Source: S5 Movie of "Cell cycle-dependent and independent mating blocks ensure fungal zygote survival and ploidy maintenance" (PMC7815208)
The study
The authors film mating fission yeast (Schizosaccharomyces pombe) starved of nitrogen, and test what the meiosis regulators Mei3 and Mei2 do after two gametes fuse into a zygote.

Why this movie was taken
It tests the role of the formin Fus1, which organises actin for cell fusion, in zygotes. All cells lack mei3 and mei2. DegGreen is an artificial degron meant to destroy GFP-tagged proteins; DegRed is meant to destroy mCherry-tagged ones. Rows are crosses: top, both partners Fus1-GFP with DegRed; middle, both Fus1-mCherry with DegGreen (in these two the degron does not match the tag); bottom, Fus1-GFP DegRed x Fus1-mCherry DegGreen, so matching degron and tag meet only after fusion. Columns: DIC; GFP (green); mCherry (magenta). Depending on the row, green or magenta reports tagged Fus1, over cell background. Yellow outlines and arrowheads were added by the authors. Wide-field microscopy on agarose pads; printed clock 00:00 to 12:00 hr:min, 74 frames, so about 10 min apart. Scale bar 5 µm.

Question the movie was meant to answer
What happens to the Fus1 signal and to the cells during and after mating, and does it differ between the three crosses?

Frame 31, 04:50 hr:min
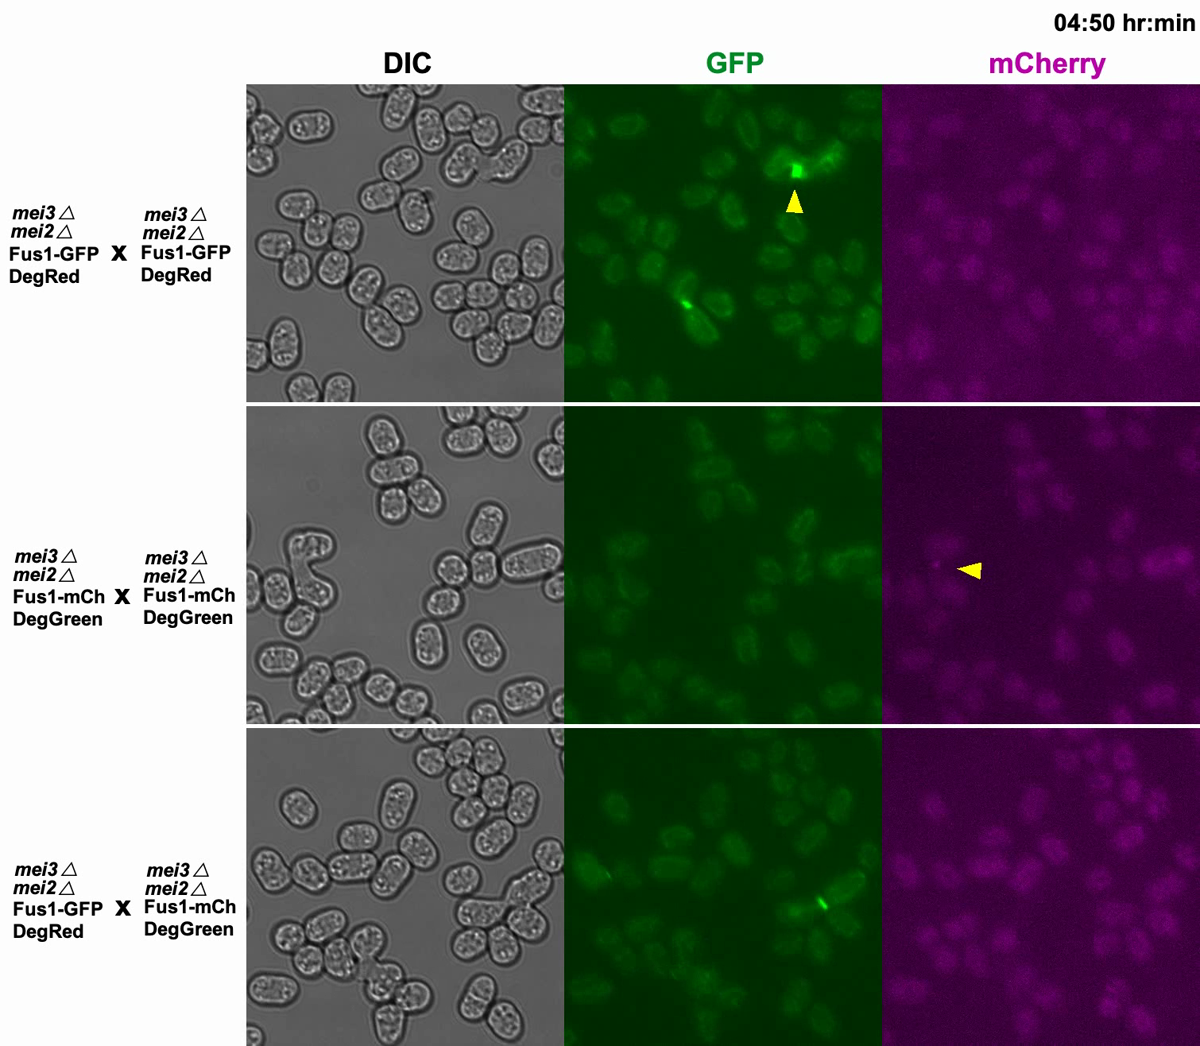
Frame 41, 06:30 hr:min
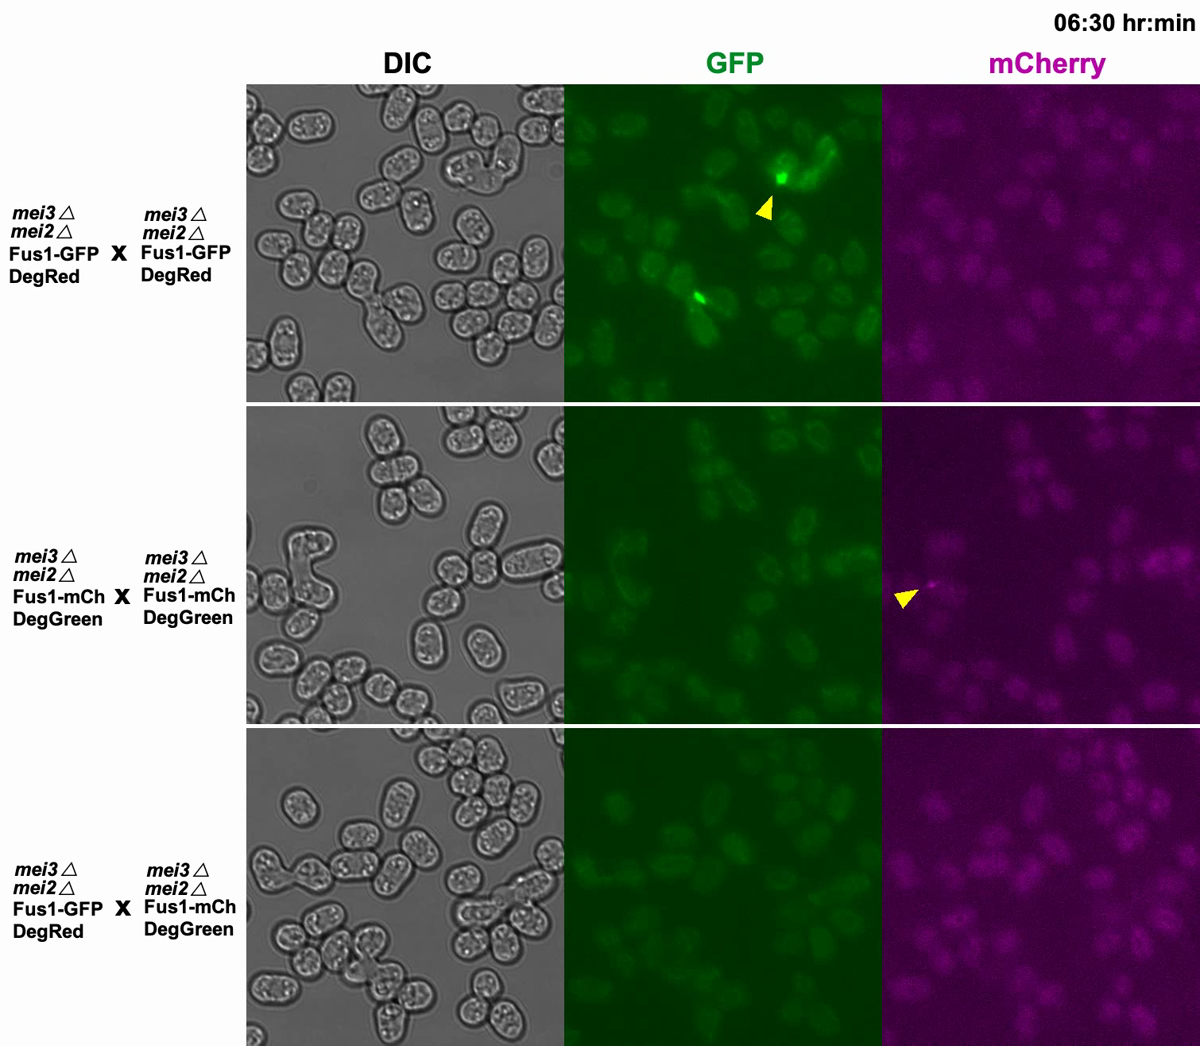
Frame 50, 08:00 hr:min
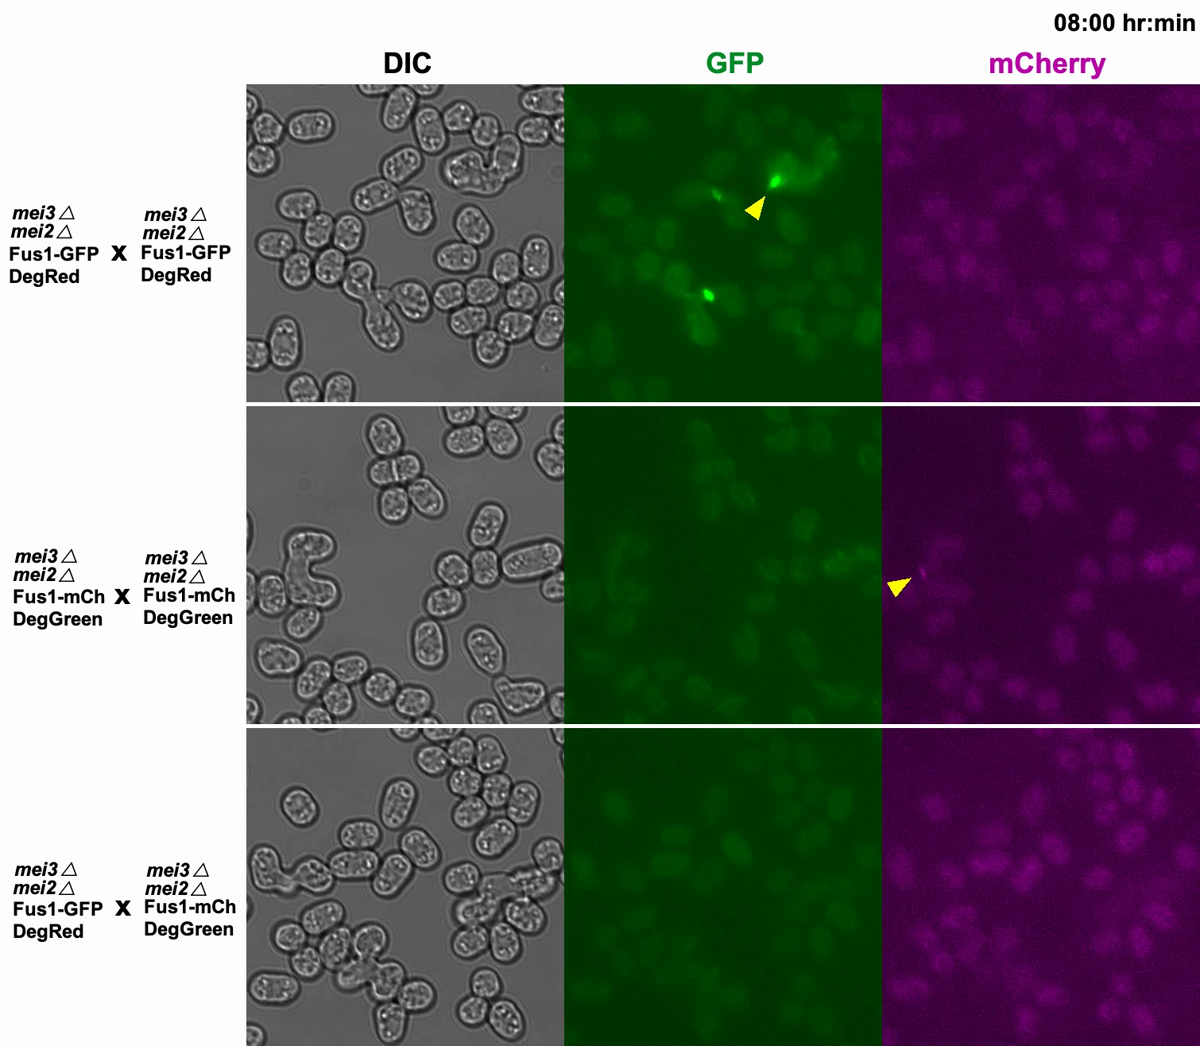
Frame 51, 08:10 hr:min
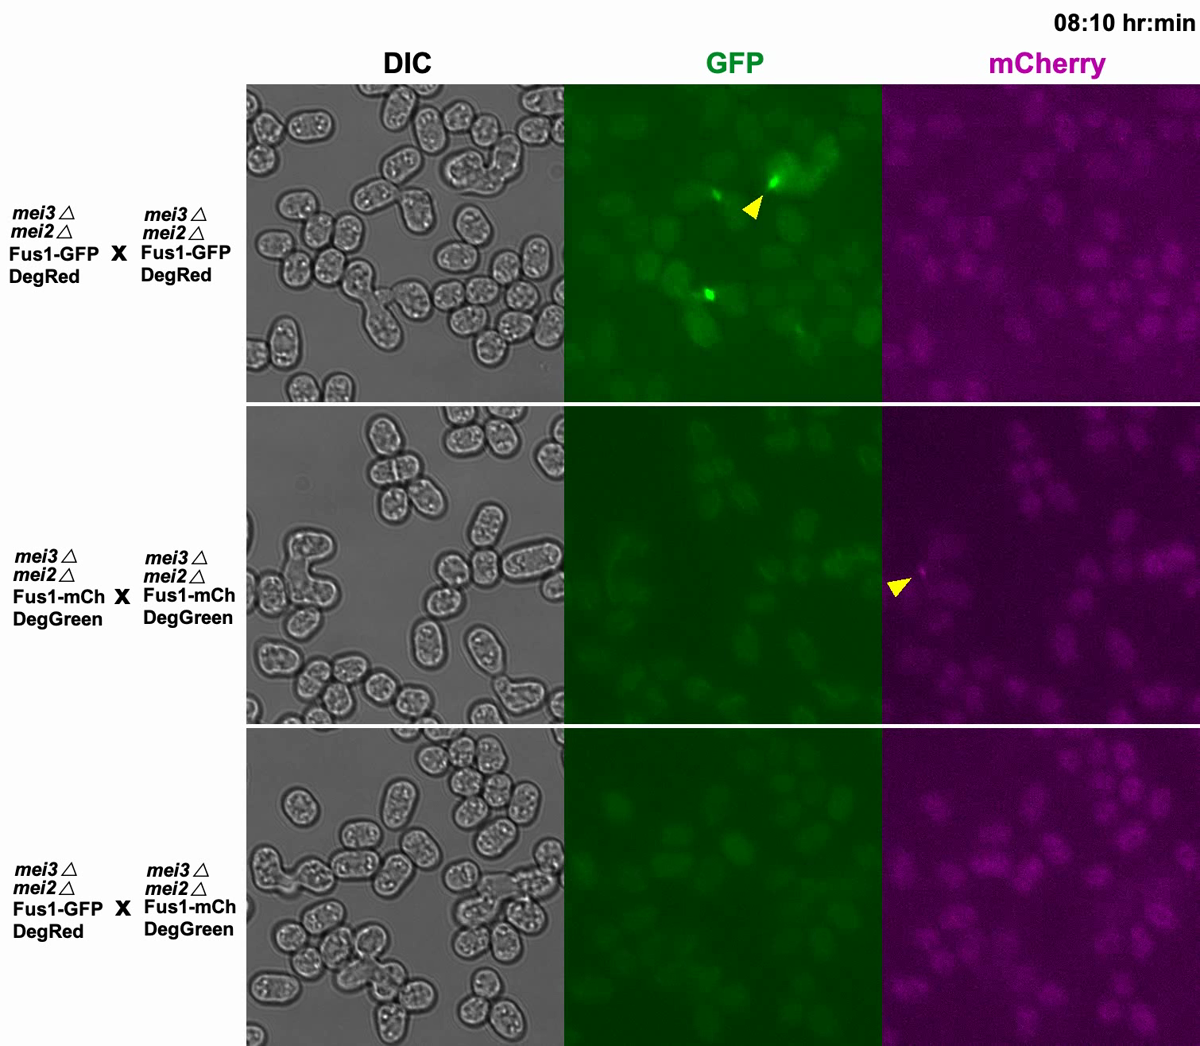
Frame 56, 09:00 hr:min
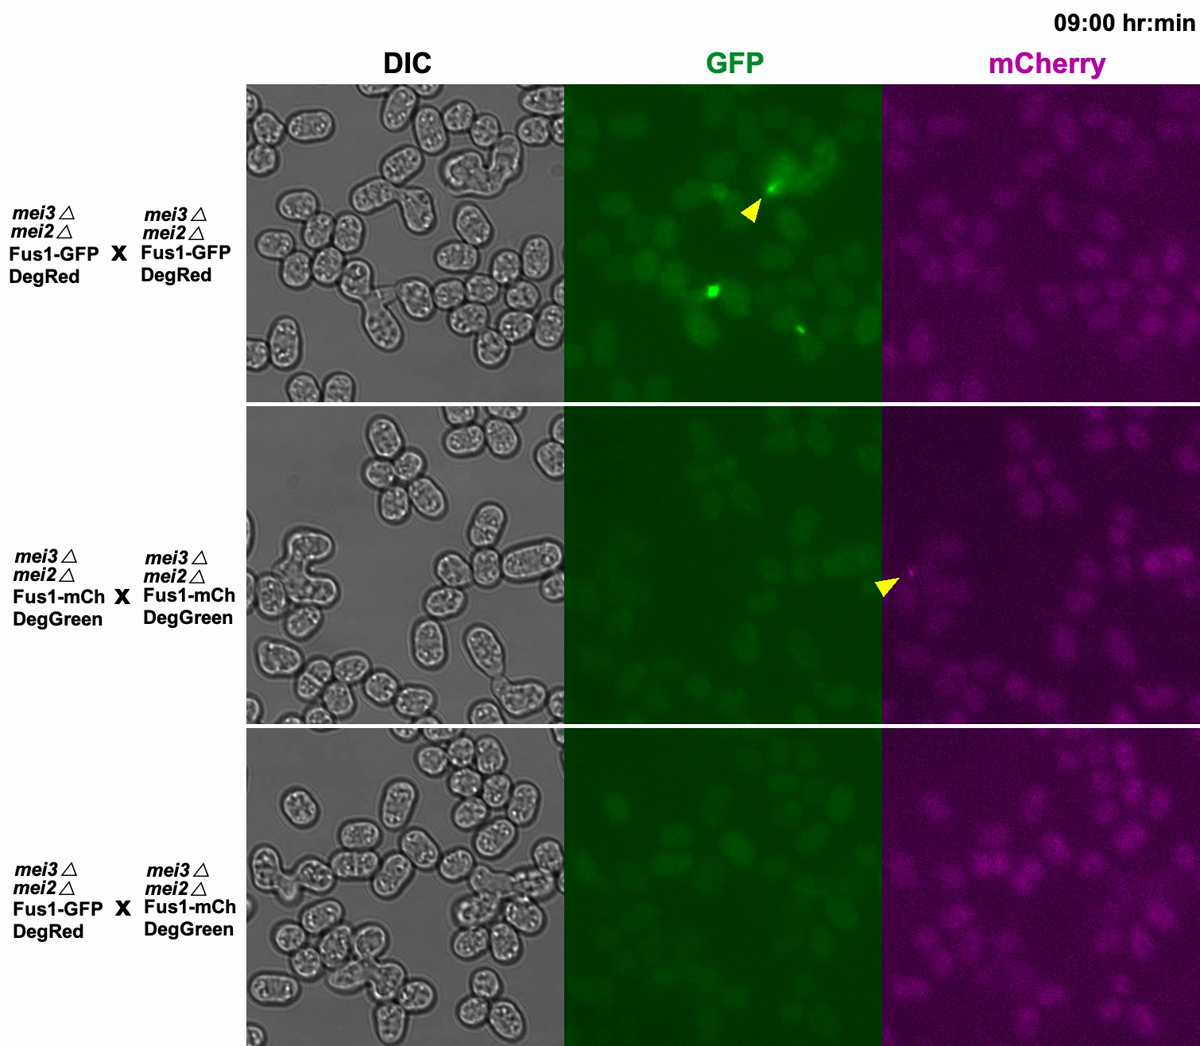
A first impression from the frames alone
Zygotes that lost their Fus1-GFP focus still grow courtship-like lobes and do not lyse. Seen: foci are gone by 04:20, 05:50 and 06:20. Lobes start near 05:10 (neck bulge from 04:40), 06:00 and 08:30, lengthen toward or beside neighbours, and all three zygotes are intact at 12:00. Established: cells lacking fus1 pair but do not fuse. Inference: re-mating separates into a growth step that tolerates loss of the Fus1 focus and a dangerous wall-digestion step that needs it. Residual Fus1 below detection, especially Fus1-mCherry, could still contribute.

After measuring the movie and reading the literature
Yeast zygotes losing Fus1 still grow lobes
In this movie three of three fission yeast zygotes that lost their visible Fus1 focus after mating still grew lobes and none burst by 12 hours, which the source paper already shows and counts in its figures.

What cannot be tested comes first: no movie of the paper tests pheromone dependence, For3 or residual Fus1 in degron zygotes, and Fus1-mCherry is unreadable in this row even at fusion. So the cause and mechanism remain inference. The lysis comparison inside this movie came out flat: 0 of 3 degron zygotes against 2 of 6 controls, expected by chance about four times in ten.

When fission yeast gametes fuse, the zygote normally stops courting and enters meiosis. Without Mei3 and Mei2 it keeps growing projections, fuses again, or bursts. The bottom cross destroys the formin Fus1, which builds the actin focus for wall digestion, after fusion.

The observation itself holds. In 3 of 3 bottom zygotes the GFP focus falls to background by 04:20, about 05:50 and 06:20, and no sustained focus returns (5.4 in zygotes, 5.9 elsewhere), apart from one weak spot in the right zygote at frame 46. A top-row focus persists from frame 29 to 59 in 1 of 2 zygotes measured; arrow overlay spoils the other. In 3 of 3 a lobe grows beside the neck to about 5-7 µm by eye. None lyses by 12:00, but the right zygote's old bodies look retracted or vacuolated. Fig 2F follows this field to 1190 min: two are outlined and intact, the third is not outlined and looks granular.

The same genotype with intact Fus1 grows lobes in 3 of 3 other movies opened. Lobes are therefore its usual behaviour, and the degron leaves them in place.

The source already reports this. S2B shows such a zygote, its legend saying the Fus1 signal vanishes 'during growth of mating projections'. S2D gives shmooing about 74% against 47-55% and lysis about 10% against 33-42%; Fig 2G gives lysis about 21% against 40-45%.

The reader's added inference, a growth step that tolerates loss of the focus and a digestion step that needs it, is only partly supported. Lysis falls but is not abolished, refertilization does not fall (about 16% against 11-12%), and DegRed removes only 63% of mCherry, so Fus1 from residue or from the new partner may still act. The claim reaches no further than this cross. Earlier papers already treat growth and fusion as separate: fus1Δ gametes pair but do not fuse, and a review lists For3, with a question mark, for growth.

Verdict: real, ordinary and already in the paper. The one loose end is the unreduced refertilization in S2D.

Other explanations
1. Residual Fus1, chiefly Fus1-mCherry, helps the lobes grow. For: DegRed lowers mCherry by 63% and fusion with fus1Δ partners only about 2-fold; bottom mCherry is blind; one weak R spot at frame 46. Against: no sustained GFP focus over frames 44-74 in 3 of 3. About 40%. 
2. Fus1 laid down before degradation sets the site, then other machinery (For3, exocyst) extends it. For: lobes start at the neck, L about 80 min after its focus is gone. Not testable: no For3 or exocyst marker in this cross. About 35%, overlapping with the main reading. 
3. Ordinary neck expansion or swelling. For: wild-type necks expand. Against: one-sided projections of about 5-7 µm in 3 of 3. About 8%. 
4. Chance survival. For: 0 of 3 is expected in about 22% of draws at 40% lysis; controls in this movie are 2 of 6. Against: Fig 2F shows L and R of the same field intact at 1190 min; M is not outlined and looks granular. For these three cells alone it cannot be excluded; for the paper's cohorts under 5%. 
5. Bleaching or defocus. Against: a top-row focus persists from frame 29 to 59 on the same clock (1 of 2 measurable), and S2C gives stable GFP without the degron. About 3%.

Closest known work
Nearest: PMC7815208 (source, opened): same zygotes, lobes after Fus1 loss, lower lysis, all counted. Left as new: only the wording that growth and wall digestion are separable, and the note that refertilization is not reduced. 
PMC9671092 (passages opened): Fus1 without its disordered region causes lysis in attempted fusion; gametes or vegetative cells, not zygotes losing Fus1. 
PMC5409535 (passages opened): fus1Δ fully fusion-defective, scored as unfused pairs; gametes only. 
PMC3718343 (passages opened): review that lists For3 (with a question mark) for signalling and shmoo growth and Fus1 for fusion, so the two steps are already treated apart; its statement that fus1 mutants still shmoo is about the unrelated budding-yeast Fus1. 
Source's ref 21 (fus1 deletion suppresses autocrine lysis) is known only through; not found or read.

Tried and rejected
Within-movie lysis comparison: 0 of 3 vs 2 of 6, no difference; survival here is not evidence by itself. Search for returning GFP foci: one weak unsustained spot in R at frame 46, none otherwise. Averaging frames 58-69 without tracking: no lobe-tip focus. mCherry in bottom row: blind. First traces included arrow pixels; my earlier statement that top-row foci (plural) stay near 100 was too broad and is cut to 1 of 2. Lengths and control counts are by eye. Not possible here: pheromone or receptor mutants, For3/exocyst/active Cdc42 markers, Fus1 immunoblot, fus1-null partner.

